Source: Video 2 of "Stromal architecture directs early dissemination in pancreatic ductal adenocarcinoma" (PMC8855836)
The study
The authors use multiphoton imaging of mouse and human pancreatic tissue to examine carcinoma cells in and around ductal structures and the organisation of the fibrillar collagen near them.

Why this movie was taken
It is part of the long-term live imaging of ductal structures in tumour tissue. A freshly excised tumour from a KPCT mouse (Kras LSL-G12D/+; p53 LSL-R172H/+; Pdx-1-Cre; ROSA26 LSL-tdTomato/+) was cut into slices of 300-350 µm and kept in medium on a temperature-controlled stage. No drug treatment is stated. Red is tdTomato, expressed in the pancreatic carcinoma cells, which form the ductal structures; cyan is label-free second harmonic generation signal from fibrillar collagen. Single panel, both channels merged. The printed clock runs from 0 to 480 min, with 25 frames, consistent with the 20 min interval in the methods. Whether each frame is a single plane or a projection is not stated. Scale bar 20 µm.

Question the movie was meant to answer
What, if anything, do the carcinoma cells in ductal structures and the surrounding collagen do over several hours in live tumour tissue?

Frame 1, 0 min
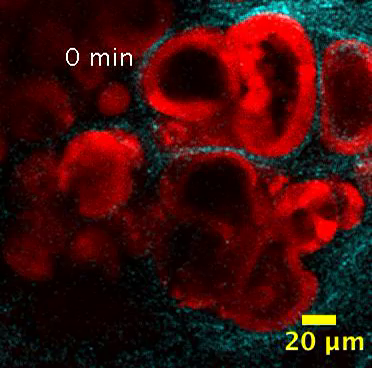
The carcinoma cells of this KPCT tumour still build glands: tdTomato-bearing epithelium closes into rings around dark lumens, so the ducts keep an inside and an outside despite mutant Kras and p53. In a normal pancreatic duct, a single polarised layer faces the lumen apically and rests basally on a basement membrane, with fibrillar collagen beyond it. Kras-driven tumours surround such ducts with a dense, fibroblast-made collagen stroma. In other carcinomas, collagen lying along the epithelial border is thought to confine cells, whereas fibres pointing outward can guide them away. The slice keeps both compartments alive together, so the experiment can ask whether the cells stay in place, move within the wall or leave it, and whether the collagen changes with them.

At the start, the ducts are intact. The largest are roughly 50-85 µm across, with walls about 10-15 µm thick, probably one cell layer. One lumen is narrow and ragged where cells bulge inward, and a lobed cluster nearby has small, divided lumens. Second harmonic signal shows thin collagen sheaths following the basal surfaces and squeezed between neighbouring ducts, with broader stroma outside. The dimmer, rounded tdTomato masses are probably ducts cut at their edges or lying deeper. One frame cannot show motility or invasion.

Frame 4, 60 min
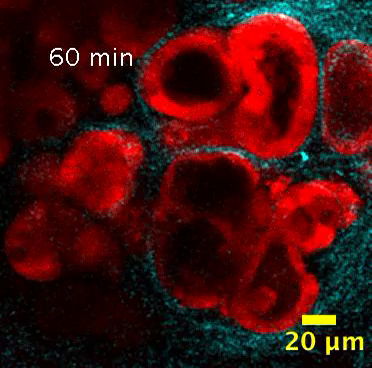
The ducts hold their places over this first hour and no cell clearly crosses into the collagen, although the epithelium changes outline at several sites. The small lobed cluster changes most: its outer lobe, first a smooth crescent set apart by a dark cleft, becomes ragged as the cleft fills in, and its small lumens lose contrast. Cells there are probably shifting against one another by actomyosin-driven shape change while staying joined, although fragmentation of dying cells could also roughen that lobe. In the pear-shaped duct below, a rounded body sharpens by 20 min and then appears as a bulge on the wall, either a cell moving along the epithelium or a fold entering the plane.

Some of this may be a small change in depth, since walls and collagen sheaths sharpen elsewhere too. A dim mass now shows a small dark space, supporting the idea that such masses are ducts cut off-centre. The sheaths keep their course, so the collagen shows no clear remodelling yet.

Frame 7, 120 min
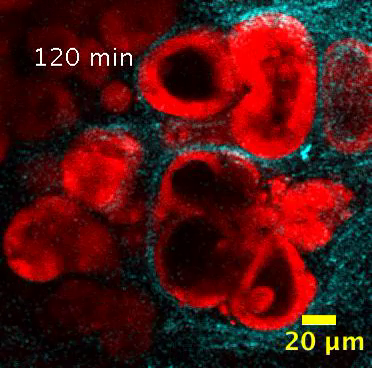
The ducts now differ in how open they look in this plane, but part of that probably comes from the tissue shifting in depth. The lobed cluster loses its small lumens step by step, until tdTomato fills nearly its whole profile by 120 min. Its cells may be pressing together and closing these spaces, or the plane may now cut the cluster's wall rather than its lumens. The second reading gains weight because collagen signal now speckles the top of the neighbouring kidney-shaped duct, and dim masses elsewhere brighten or appear together. This weakens my earlier preference for cells shifting within that cluster.

The kidney-shaped duct's lumen also narrows and becomes interrupted, perhaps as cells bulge inward. In the pear-shaped duct, the rounded body, about 13 µm across, stays at the same wall site, so it looks less like a migrating cell and more like a rounded cell or a fold. Specks only a few micrometres wide beside that duct are too small to be whole invading cells. The collagen sheaths keep their course.

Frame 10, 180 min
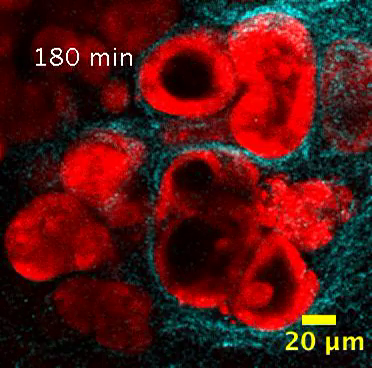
The carcinoma cells stay inside their ducts through the third hour, and much of the apparent change probably comes from the tissue settling relative to the imaging plane. Collagen signal spreads over the ragged lobed cluster, the cap of the kidney-shaped duct and the oval duct beside it, as if the plane were grazing their basal surfaces. Meanwhile the dim ducts on the opposite side gain sharper outlines and lobes. Such coordinated change favours a tilt or drift over many ducts remodelling at once, and further weakens the idea that the lobed cluster closed its lumens by contraction.

The pear-shaped duct shows a better candidate for cell movement: its rounded body loses its separate rim and broadens into a bulge continuous with the wall, narrowing the lumen. This could be cells shifting or spreading along the epithelium, or a fold cut at a new level.

The periductal sheaths keep their course. A bright collagen fragment below the kidney-shaped duct fades, more likely leaving the plane than being degraded.

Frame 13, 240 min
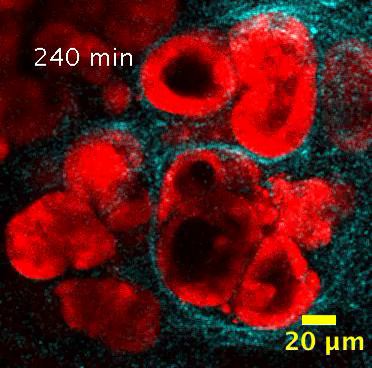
The carcinoma cells keep their ducts closed through the fourth hour, but some duct walls are probably changing shape locally as the tissue shifts in depth. In the large duct with two lumens, tdTomato spreads across much of the upper lumen, reducing its open core from roughly 25 to 13 µm, while the lower lumen and collagen sheath hardly change. Cells may be bulging inward or sliding along the wall, though an oblique cut through the epithelium could look the same. The nearby round duct's lumen also turns from smooth to angular within an almost unchanged outer contour.

Continued brightening and sharper lobes in the once-dim ducts still favour tissue drift. Collagen speckle persists over the ragged cluster and strengthens over the kidney-shaped duct's cap, as expected if the plane keeps grazing their basal surfaces. The tissue inside the two-lobed, once-dim duct shows no consistent direction of movement so far. The pear-shaped duct's bulge flattens further into its wall, consistent with cells spreading there. No cell clearly enters the stroma, and the sheaths keep their course.

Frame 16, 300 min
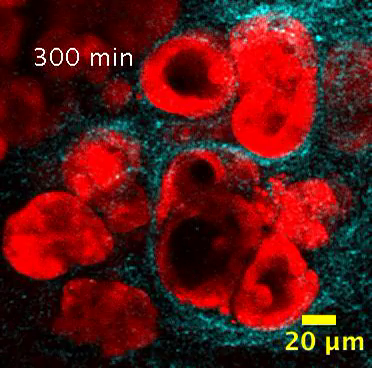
The carcinoma cells of the two-lobed, once-dim duct now appear to circulate together within an outline that keeps its place. Along the wall facing its oval neighbour, tdTomato-bearing tissue slides at about 3-4 µm/h in one sense around the duct's centre, counterclockwise as viewed, and much of the opposite side drifts the same way. The darker inner pockets, perhaps lumens, move with it. In other confined epithelia, such as mammary acini, coupled cells rotate in this way (PMC4686989). Cells crawling together on their basement membrane are a likely cause here; a twisted lumen passing through the plane is the main alternative.

In the round duct, a smooth stretch of epithelium becomes notched by 280 min, then shows a rounded bulge about 10 µm wide in the lumen by 300 min. One or two cells may be rounding or sliding apically, but collagen speckle is also growing over that side, so an oblique cut is possible. The pear-shaped duct's bulge rounds up again into a knob at the same site, so my earlier reading that its cells were spreading into the wall looks wrong. The lower lumen of the kidney-shaped duct shrinks to a pocket about 12 µm across. The collagen sheaths hold their course, and no cell visibly crosses them.

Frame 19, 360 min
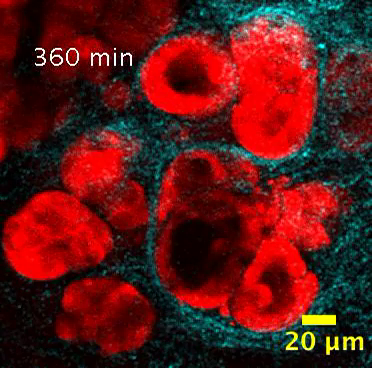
The carcinoma cells of the two-lobed duct keep circulating in the same sense, and now the tissue moves that way around the whole profile, at about 1.5-5 µm/h, while the outer contour stays within about 2 µm. One dark pocket slides along the wall facing the oval duct as the pockets deeper in and on the far side shift in the matching directions. Depth drift alone would not readily move all sides the same way round, so coordinated cell movement inside the duct gains weight. Neighbouring ducts show no comparable turning.

One small lumen seems to shut. In the large duct, the upper lumen's open core stays about 13-15 µm across through 320 min, narrows by 340 and is filled with dim tdTomato by 360. Cells may be bulging across the gap, but the lumen's sloping end could also be entering the plane. Collagen speckle spreading further over the ragged cluster and the kidney-shaped duct's cap shows that depth drift continues.

The round duct's bulge stays on the same wall without visibly splitting, which makes a dividing cell less likely, and the pear-shaped duct's knob also stays anchored. In the oval duct, a separate lobe merges with the bright core by 320 min, perhaps as cells regroup. No cell visibly crosses the sheaths, which hold their course.

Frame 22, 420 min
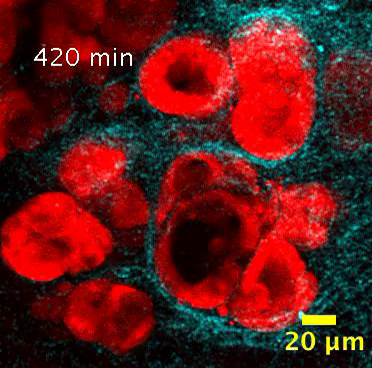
The carcinoma cells still stay inside their ducts, and most of this hour's change looks like new depths of the glands entering the plane. In the large duct, a dark cleft carrying faint collagen signal appears by 400 min between the dim upper chamber and the lower lumen, whose upper wall becomes a clear rim. The two chambers are therefore probably adjoining branches or a deep fold, so my suggestion that cells bulged across and closed the upper lumen looks weaker.

The two-lobed duct no longer circulates as a whole: the tissue on its different sides now moves in mixed directions, and its inner pockets draw out toward a slanting cleft. The turning was therefore transient, or its moving layer has left the plane. A dim tdTomato mass appears beside the lowest duct by 380 min, too large and too sudden for migrating cells, so it is more likely a deeper lobe. The oval duct's cap and cleft disappear, which undercuts my idea of cells regrouping there.

Local shape change remains possible: the round duct's bulge blends into a thicker-looking wall, and the pear-shaped duct's knob broadens into its lower wall. Collagen speckle over both walls, however, suggests a grazing cut. The main sheaths hold their course.

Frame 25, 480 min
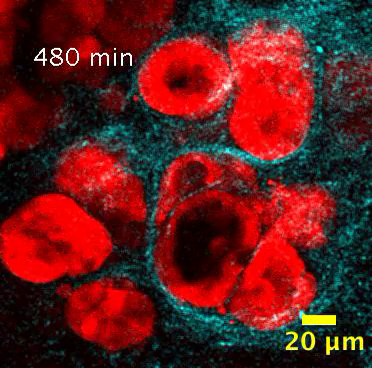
The carcinoma cells end eight hours still enclosed in their ducts, with no visible crossing of the collagen. In the large duct, a thin collagen line now runs along the cleft between its two chambers, and another cleft sharpens against the pear-shaped duct. This strengthens the reading of adjoining branches, each with its own basal surface, rather than one lumen closed by bulging cells.

The dim mass beside the lowest duct disappears by 460 min, as expected for a deeper lobe leaving the plane. A body about 8 µm across remains there without moving: perhaps the lobe's tip, perhaps a lone cell, but no exit was seen. Inside that duct, a bright crescent along the wall becomes a sharp-edged wedge reaching inward, about 10 by 15 µm by 460 min, probably one or two cells changing shape or tilting into the plane, while patches around it brighten.

The pear-shaped duct's lumen fills in further, either by cells crowding inward or by an off-centre cut. The two-lobed duct's slanting cleft persists without renewed circulation. The sheaths show no clear remodelling.

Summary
In this KPCT tumour, carcinoma cells still build ducts: closed tdTomato epithelium around lumens, with fibrillar collagen sheathing the basal side. Over 480 min the ducts keep their places and neighbours, and the main sheaths keep their course. Inside them, the picture changes. Between 240 and 360 min the tissue of the two-lobed duct circulates in one sense within a nearly fixed outline, at roughly 2-5 µm/h over most of its profile, and then stops. This fits carcinoma cells moving together along the inside of the duct rather than leaving it. Elsewhere, the lobed cluster's small lumens disappear by 120 min, the kidney-shaped duct's lumen shrinks to a small pocket, the round duct shows a bulge from about 300 min, and the pear-shaped duct's knob stays anchored as its lumen fills in.

Much of that other change, however, fits the tissue shifting in depth: dim ducts brighten, collagen speckle spreads over duct caps, and whole lobes appear or vanish. From 400 min a cleft, lined with collagen by 480 min, separates the large duct's two chambers, so I dropped my idea that bulging cells closed its upper lumen.

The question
The movie answers partly. It shows that ducts and their main collagen sheaths persist for eight hours, and that no tdTomato cell visibly crosses into the stroma. It supports coordinated, angular cell movement within one duct: the two-lobed duct at 240-360 min is the strongest evidence, because all sides turn the same way while the outer contour barely changes. Other ducts show no sustained turning that can be told from depth change. The movie does not show what drives the motion, or that single cells travel around the wall, since individual cells are not resolved and depth drifts. One field, one apparent depth and 20 min intervals cannot exclude invasion elsewhere, rapid events or subtle fibre remodelling.

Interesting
1. One duct turns while its neighbours do not. Coupled cells in confined epithelia, including mammary acini, can rotate coherently (PMC4686989); a duct wall held inside a collagen sheath may confine carcinoma cells similarly. A twisted lumen crossing the plane could mimic this. Moderate confidence in the turning, low in its cause. Test: repeated z-stacks with nuclear labels to track cells, with and without integrin or myosin inhibition.

2. Collagen lies between the large duct's adjoining chambers at 480 min. It could mark a septum between branches or a deep fold, and so compartmentalise the tumour gland. Moderate confidence that it was already there and came into view; low that it is new. Test: three-dimensional reconstruction with laminin staining.

3. Small tdTomato bodies persist outside the epithelium: specks beside the pear-shaped duct from 120 min, and an 8 µm body near the lowest duct at the end. They could be blebs, dying fragments, protrusion tips or a lone cell. Low confidence. Test: faster volumetric imaging with nuclear and caspase reporters.

